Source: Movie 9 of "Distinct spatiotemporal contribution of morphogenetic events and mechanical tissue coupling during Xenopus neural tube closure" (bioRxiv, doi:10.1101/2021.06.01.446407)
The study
The authors film living frog embryos while the flat neural plate becomes the neural tube. They track cells and alter cell behaviours or tissue tension to ask how the neural plate and the neighbouring surface ectoderm contribute.

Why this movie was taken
It is the third of three example recordings of closure; no knockdown or drug is mentioned for it. Embryos in this set express membrane-targeted fluorescent markers, which outline cells; here the signal is shown in cyan. The exact marker is not stated for this file. mRNA is injected into early blastomeres, so dark areas may simply be unlabelled cells. Single panel, wide view of one embryo, confocal with a 10x objective. Frames are 3 min apart, 67 frames, so about 3.3 h if all are shown. No clock, scale bar or labels appear in the frames shown; the exact starting stage and the orientation are not stated for this movie.

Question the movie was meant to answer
How do tissue shape, cell position and apical cell area change during closure, and do place and timing differ along the head-to-tail axis?

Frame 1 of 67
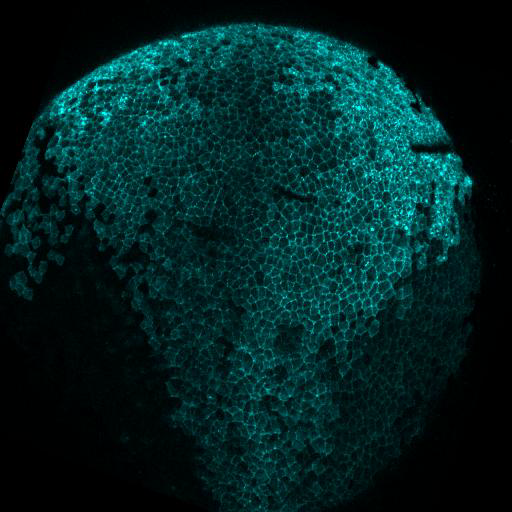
The dorsal ectoderm of this frog embryo is still an open, continuous sheet at the start, with no closed tube or paired folds meeting at a midline. In *Xenopus* this sheet includes the neural plate, which will become brain and spinal cord, flanked by surface ectoderm, the future epidermis. From other work, the plate narrows and lengthens by convergent extension. Its superficial cells also shrink their apices as actomyosin contracts beneath the membrane and pulls on cadherin junctions. Apical shrinkage wedges the cells and bends the plate, while the surface ectoderm moves medially until the folds meet and fuse. The recording asks when and where cells shrink and move along the head-to-tail axis.

The membrane marker outlines closely packed polygonal apices, mostly without strong elongation. Cells across the upper middle look smaller than many toward the lower flank, so the neural plate probably lies there, although curvature foreshortens cells near the rim and the axis cannot yet be assigned. Scattered and broad dark patches have ragged, cell-sized borders, fitting unlabelled descendants of uninjected blastomeres rather than gaps in the epithelium. A short dark slit within the sheet could be a shallow local groove or a shadow; later frames should show whether it deepens.

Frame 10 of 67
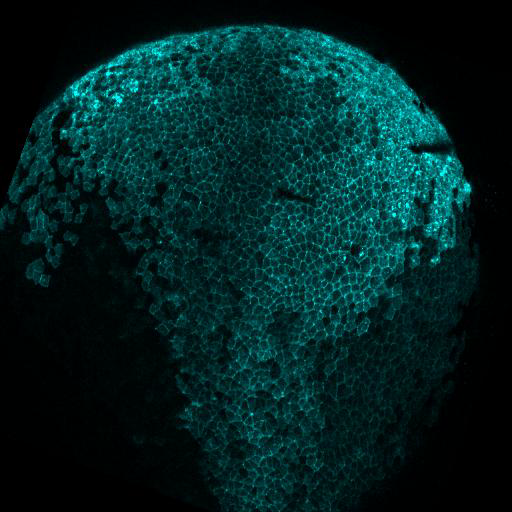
The neural plate has begun convergent extension. In 27 min the labelled strip toward the lower edge narrows by about a tenth and lengthens by about 15%, so its area hardly changes. The broad plate above it travels two to three cell widths toward the upper rim, while ectoderm beside the strip's lower end moves the opposite way. Rolling would carry both ends in one direction, so this is real elongation, and it suggests a head-to-tail axis running from the upper rim to the lower edge. The sheet stays open and continuous, with no raised folds or groove.

Strip cells do not become longer along the axis as their tissue does, so they are probably exchanging neighbours. In other work on this tissue, planar-polarity proteins gather at the junctions that shrink during such exchanges (PMC6115189). Flank ectoderm moves medially by one to two cell widths on the left and about as far beside the right trunk, but hardly at all beside the right side of the broad plate. Flank cells keep their neighbours, so they travel as a cohesive epithelium. The slit noted earlier stays put while cells shift past it, so it is more likely a shadow than a groove.

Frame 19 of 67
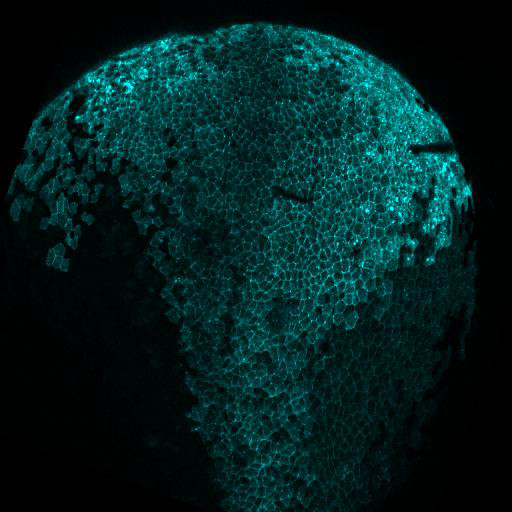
Convergent extension continues at the same pace in the trunk. The labelled strip again narrows by about a tenth and lengthens by about 15%, with its area unchanged, and the broad head-side plate moves another two cell widths toward the upper rim. That plate narrows only slightly and barely lengthens, so elongation is concentrated in the trunk, and the trunk probably pushes the head plate forward. In other vertebrates too, convergent extension elongates the hindbrain and spinal cord but not the forebrain and midbrain (PMC9010020).

Left-flank surface cells move one to two cell widths inward and about one toward the upper rim, by similar amounts along the flank, while keeping their arrangement. Ectoderm beside the right trunk moves medially and tailward by comparable amounts, so both flanks converge as the axis lengthens.

The upper rim now has a shallow notch beside a slight bulge, perhaps the start of bending, but no paired folds are clear. Because strip area is conserved, apical constriction has probably not begun in the trunk; the tighter packing left of the centre lies on a curved surface and could be tilt.

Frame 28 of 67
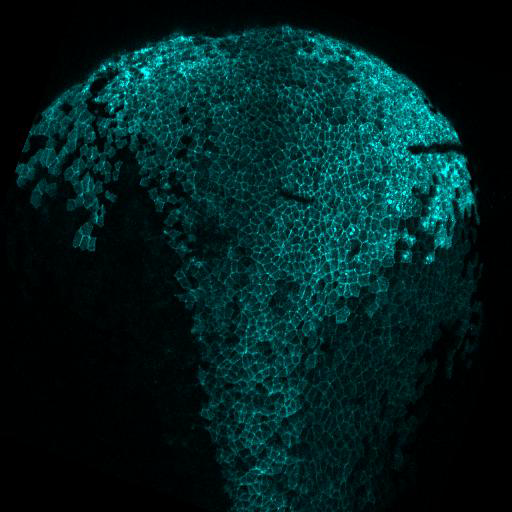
The trunk is still converging and extending, and the dorsal ectoderm is still open. The labelled strip narrows by about 15% from both sides and lengthens by about as much, so its cells are still rearranging more than shrinking. The head-side plate advances another two cell widths toward the upper rim, with only about 7% narrowing.

The left-flank patch of large labelled cells moves a little over two cell widths medially, and also toward the rim, keeping its neighbours. It advances farther than the facing edge of the small-celled domain, so the unlabelled ectoderm between them narrows by more than a tenth. On the right, surface ectoderm beside the trunk lengthens head-to-tail by about 15%, matching the plate, although more of it is also turning into view. Neural and surface tissue therefore deform together, but this does not show which drives. The upper right flank scarcely moves medially.

Beside the rim notch, the left shoulder of small, bright cells stands slightly prouder, possibly an early neural fold. Apices there look crowded, consistent with constriction, but steep tilt prevents a firm reading. The central plate has not clearly sunk.

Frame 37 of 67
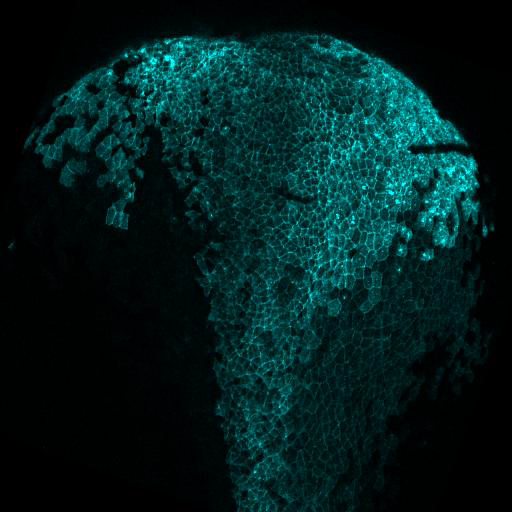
The trunk is starting to switch from rearrangement to surface shrinkage. Its labelled strip is only about three-quarters to four-fifths of its previous width, but it now lengthens by only about a tenth, so its surface area falls by roughly a tenth for the first time. The head-side plate loses a similar share of area, and its travel toward the rim has slowed to under two cell widths. Early apical constriction in both regions would explain this, with tilt adding to it where the surface curves.

Along the inner side of the right-hand bright domain, a lengthwise band of small, crowded apices is clearer, consistent with constriction at a bending zone.

Left-flank surface cells advance nearly three cell widths medially, their fastest so far, keeping large apices and their neighbours. They again outpace the facing edge of the small-celled domain, so the unlabelled tissue between them narrows. That tissue may include lateral neural plate that is itself converging, so faster flank movement is no evidence of active crawling. In *Xenopus*, perturbation studies are reported to show the medial movement is passive and driven by plate remodelling (PMC9868421), although others assign deep ectoderm cells a pulling role (PMC5106510).

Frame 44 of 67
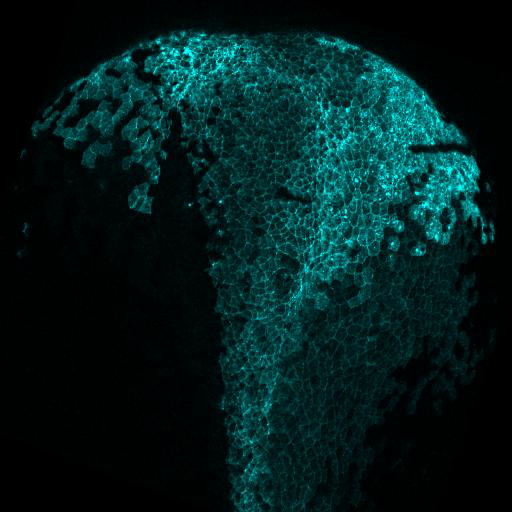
The neural plate has largely stopped extending and is now narrowing faster, and its right-hand border is resolving into a probable neural fold. In 21 min the trunk strip loses about a quarter of its width, mostly because its right border moves in, while lengthening by only about 4%. Its surface area drops by nearly a fifth. Head-plate area falls by a similar amount, with slight shortening as well as narrowing, and its travel toward the rim slows to about one cell width. Convergent extension is therefore giving way to apical constriction and folding in both regions at about the same time.

Along the right border, from the head-side domain into the strip, crowded, bright small apices meet larger surface cells at a sharp, nearly continuous line. That fits actomyosin-driven apical constriction at a bend, with surface ectoderm following medially, although tilt exaggerates the crowding. The upper right inner border has barely moved, so narrowing is uneven along the axis.

The left-flank cells move about two cell widths inward, keeping large apices. The strip's straight left edge hardly moves, so in the trunk it may be a label boundary near the midline.

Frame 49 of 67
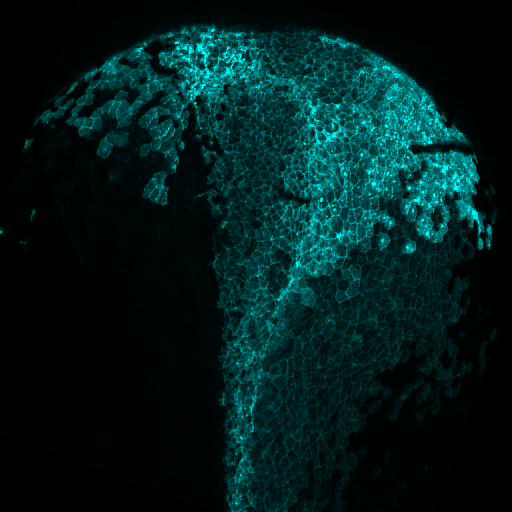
The neural plate is shrinking its surface quickly in both trunk and head, and the narrower trunk is closing in first. In 15 min the labelled trunk strip loses roughly 30% of its width, steadily, as its right border advances against a nearly static left edge. If that edge is near the midline, this is half of the plate collapsing inward, with the left half unlabelled. The strip no longer lengthens appreciably, and its apices look smaller and brighter, as expected if constriction is folding tissue inward, though some may be tilting out of view. The right surface ectoderm follows without a break.

The broad head plate has almost stopped moving toward the rim. It narrows by about a sixth and also shortens head-to-tail by nearly a tenth, so it contracts in both directions while the trunk contracts across its width only. A crowded arc joins the left shoulder to the right fold, probably the anterior neural fold, and the larger cells beyond it are then likely surface ectoderm.

The left-flank cells move a little over one cell width inward, keeping large apices, and the unlabelled gap ahead of them narrows. No folds have visibly met.

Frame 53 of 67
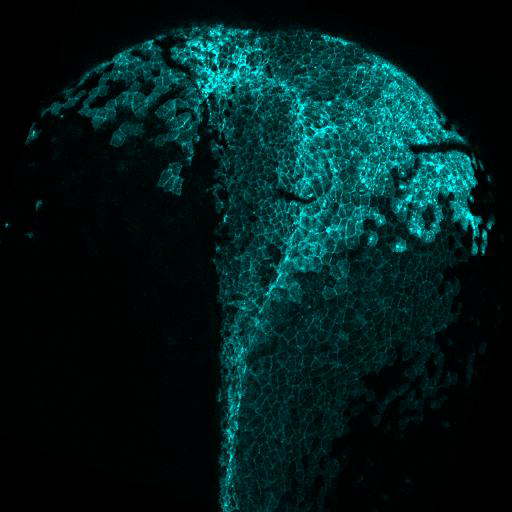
The neural folds are now converging on the midline from both sides, and the trunk is nearest to closure. In 12 min the trunk strip loses about a third of its width, and somewhat more toward the tail end, leaving a sliver of crowded, bright apices. The right surface ectoderm follows up to that sliver with large apices and no break. Neural cells are therefore probably constricting and folding inward out of view, so some of the loss is tissue hidden by the fold.

The head plate narrows by roughly a fifth, somewhat faster than before. Its right border and the left-flank cells each move about one cell width inward, at similar speed, while the label edge between them moves less. The unlabelled gap, now about a fifth to a quarter narrower, is only about a third as wide as the labelled head plate. If the plate is symmetrical, the label edge in the head therefore lies left of the midline, and the gap holds only its left margin and adjoining ectoderm. Apices inside the head plate look slightly smaller, consistent with constriction, although tilt could contribute. Fusion cannot be judged because the left trunk is unlabelled.

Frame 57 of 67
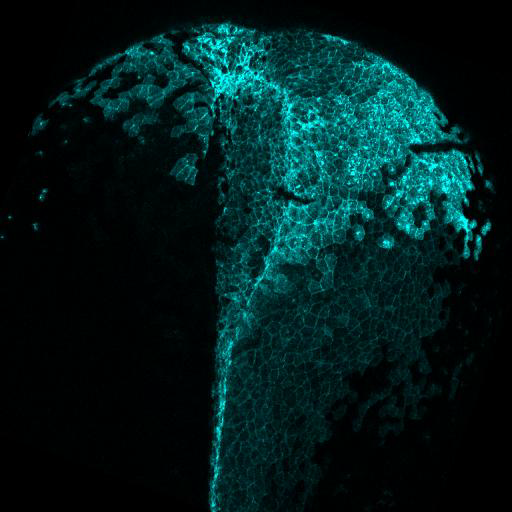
The neural plate keeps closing from both sides, and near-complete narrowing now extends farther headward along the trunk. The trunk sliver loses roughly another 40% of its width in 12 min, leaving a line of crowded, bright apices only a few cells wide at most, with large surface ectoderm cells right beside it. Probably the remaining neural cells are constricting and being folded inward.

The head plate narrows by about a fifth, steadily and without bursts, and shortens by about a tenth along the axis. Its right fold moves about one cell width inward and the left-flank surface cells slightly more, and the unlabelled gap between those cells and the plate shrinks by a quarter to a third. Both flanks are therefore converging on a still-open head plate.

Toward the tail, the label edge itself now shifts slightly left; the right side may be advancing more than the left, or the embryo may be rolling. Fusion remains unproven because the left trunk is unlabelled.

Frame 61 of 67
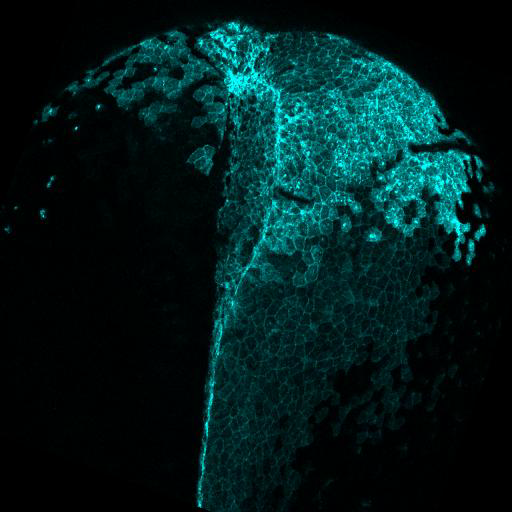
The neural folds keep converging, and the trunk is probably at or close to apposition while the head plate remains open but narrows faster. In 12 min the trunk's crowded neural apices shrink to a bright line about one cell wide, flush with large surface ectoderm cells, so most labelled neural cells there have probably folded inward.

The head plate loses about a quarter to a third of its width and also shortens slightly. Left-flank surface cells advance by a little over one cell width, slightly more than the right fold does, and the unlabelled gap ahead of them at least halves. The right fold sharpens from a diffuse crowded band into a straight, continuous line. This suggests aligned junctions under tension, perhaps an actomyosin cable, although a steeper fold would look similar.

The label edge now shifts rightward in the head and leftward toward the tail, so it is not a fixed midline reference; slight rotation or unequal advance of the two sides could explain this. Fusion still cannot be confirmed.

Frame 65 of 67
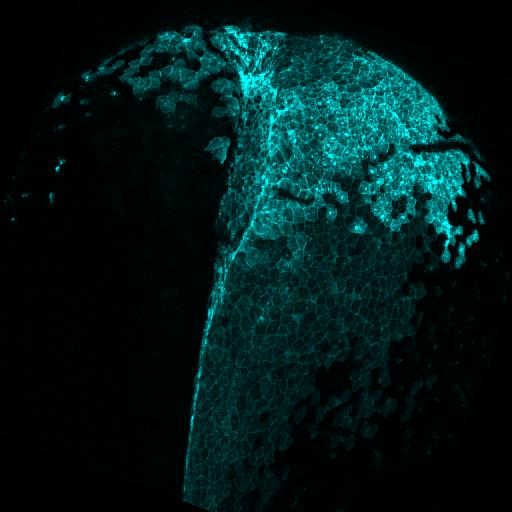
The neural folds are closing fastest in the head, which remains open, while the tail-ward trunk has probably lost its last labelled neural surface. In 12 min the head plate narrows steadily by about a third. Left-flank surface cells advance by more than one cell width, the right fold moves slightly less near the head end than toward the trunk, and the unlabelled gap on the left at least halves again. Plate apices look more tightly packed, and the plate also shortens along the axis, fitting continued constriction, although folding could hide part of their area.

Toward the tail, the bright neural line thins and fades until large surface ectoderm cells sit directly at the label edge, as expected if neural cells have gone beneath the surface. The taper into the open plate shifts headward, but nearby ectoderm moves that way too, by about one cell width, so zippering accounts for only part of it.

At the anterior fold, ectodermal cells stretch toward the crowded bright cluster, suggesting tension there. The label edge keeps pivoting, probably from slight rotation, and fusion remains unconfirmed.

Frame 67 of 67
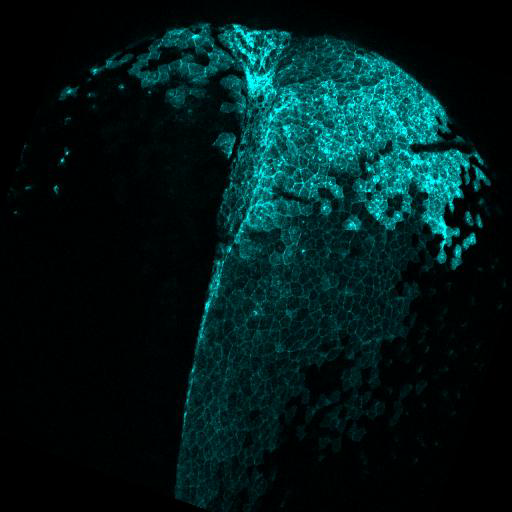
The head neural plate keeps closing to the end of the recording, still as a narrow open furrow. In 6 min its labelled part narrows by roughly a fifth. The left-flank surface cells advance by about half a cell width and almost touch it, so nearly all the intervening unlabelled tissue has been drawn in or folded under. Right surface ectoderm also moves medially, keeping large apices, consistent with continued constriction inside the plate and surface tissue following.

Near the head end, the right fold broadens from a crisp line into a crowded band, which weakens my cable suggestion; surface cells may be rolling over its crest. In the trunk, the neural line disappears over a longer tail-ward stretch, while the taper into the open plate barely shifts. Zippering is therefore not evident here.

Overall, the trunk first narrowed while lengthening and the head plate moved forward; both then lost surface area, and the narrow trunk strip disappeared first while the broader head plate stayed open. The movie does not show fusion or separate push from pull.

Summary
The frog's neural plate first narrows and lengthens, then shrinks its surface and folds inward, while surface ectoderm follows as a cohesive sheet. At 0 min the ectoderm was open and nearly flat, with mostly polygonal apices. By about 108 min the labelled trunk strip had narrowed to a little over half its width and lengthened about 1.7-fold, with little loss of area until the last half hour. Its cells did not elongate to match, so they probably exchanged neighbours, as in convergent extension. Over the same time the head plate moved some eight cell widths toward the upper rim with little lengthening, and the tail end moved the other way. Between about 108 and 144 min extension and forward movement nearly stopped, narrowing accelerated, surface area fell in both regions, and a probable neural fold resolved along the right border. Apical constriction and folding would explain this. By 168 min the labelled trunk plate was a line at most a few cells wide, while the head plate remained broad. The head plate then narrowed to roughly two-fifths of its 168-min width by 198 min. By then the tail-ward neural line had disappeared, leaving surface ectoderm at the label edge. The head plate ended as a narrow open furrow, and fusion was never visible.

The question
Largely answered for tissue shape and cell position, less so for apical area. There are two phases. Until about frame 37 the trunk converges and extends while the head plate travels forward and narrows modestly. From about frames 28–44 both regions begin losing surface area, at similar times. The trunk then narrows with almost no change in length, whereas the head plate contracts both across and along the axis (frames 44–65). The trunk strip nearly vanishes by frame 57; the head plate, broader at the switch, narrows fastest between frames 57 and 67. In a related frog, anterior cells constrict gradually and posterior ones late and rapidly (PMC9010020), broadly as here. This assumes the head lies toward the upper rim, as the anterior fold suggests. Area was followed for tracked tissue patches, not single cells, and tilt and folding also shrink them. The unlabelled left side prevents judging fusion, and the movie cannot separate plate pull from active ectoderm movement; perturbation studies are reported to favour passive ectoderm (PMC9868421).

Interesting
1. The trunk label border changes from ragged to nearly straight, with no obvious labelled cells crossing it (frames 1, 49, 67). Superficial left and right cells may mix little at the midline, but the 1.7-fold lengthening would itself stretch the border straight, and folding may hide mixing. Confidence: moderate for the straightening, low for the cause. Test: label each half differently and image deep layers.

2. At the anterior fold, crowded bright cells form a waist from which elongated cells fan out (frames 57, 67). This could be a site where converging folds concentrate tension. Confidence: moderate for the shape change, low for tension, because curvature distorts outlines. Test: laser cuts along and across the waist, measuring recoil, with live myosin imaging.

3. The right fold sharpens into a long, continuous bright line, then partly broadens near the head (frames 49, 57, 61, 67). A transient actomyosin cable could align the neural–surface boundary, though a steep fold would look similar. Confidence: low. Test: image F-actin and phosphorylated myosin in cross-section, then ablate the line.

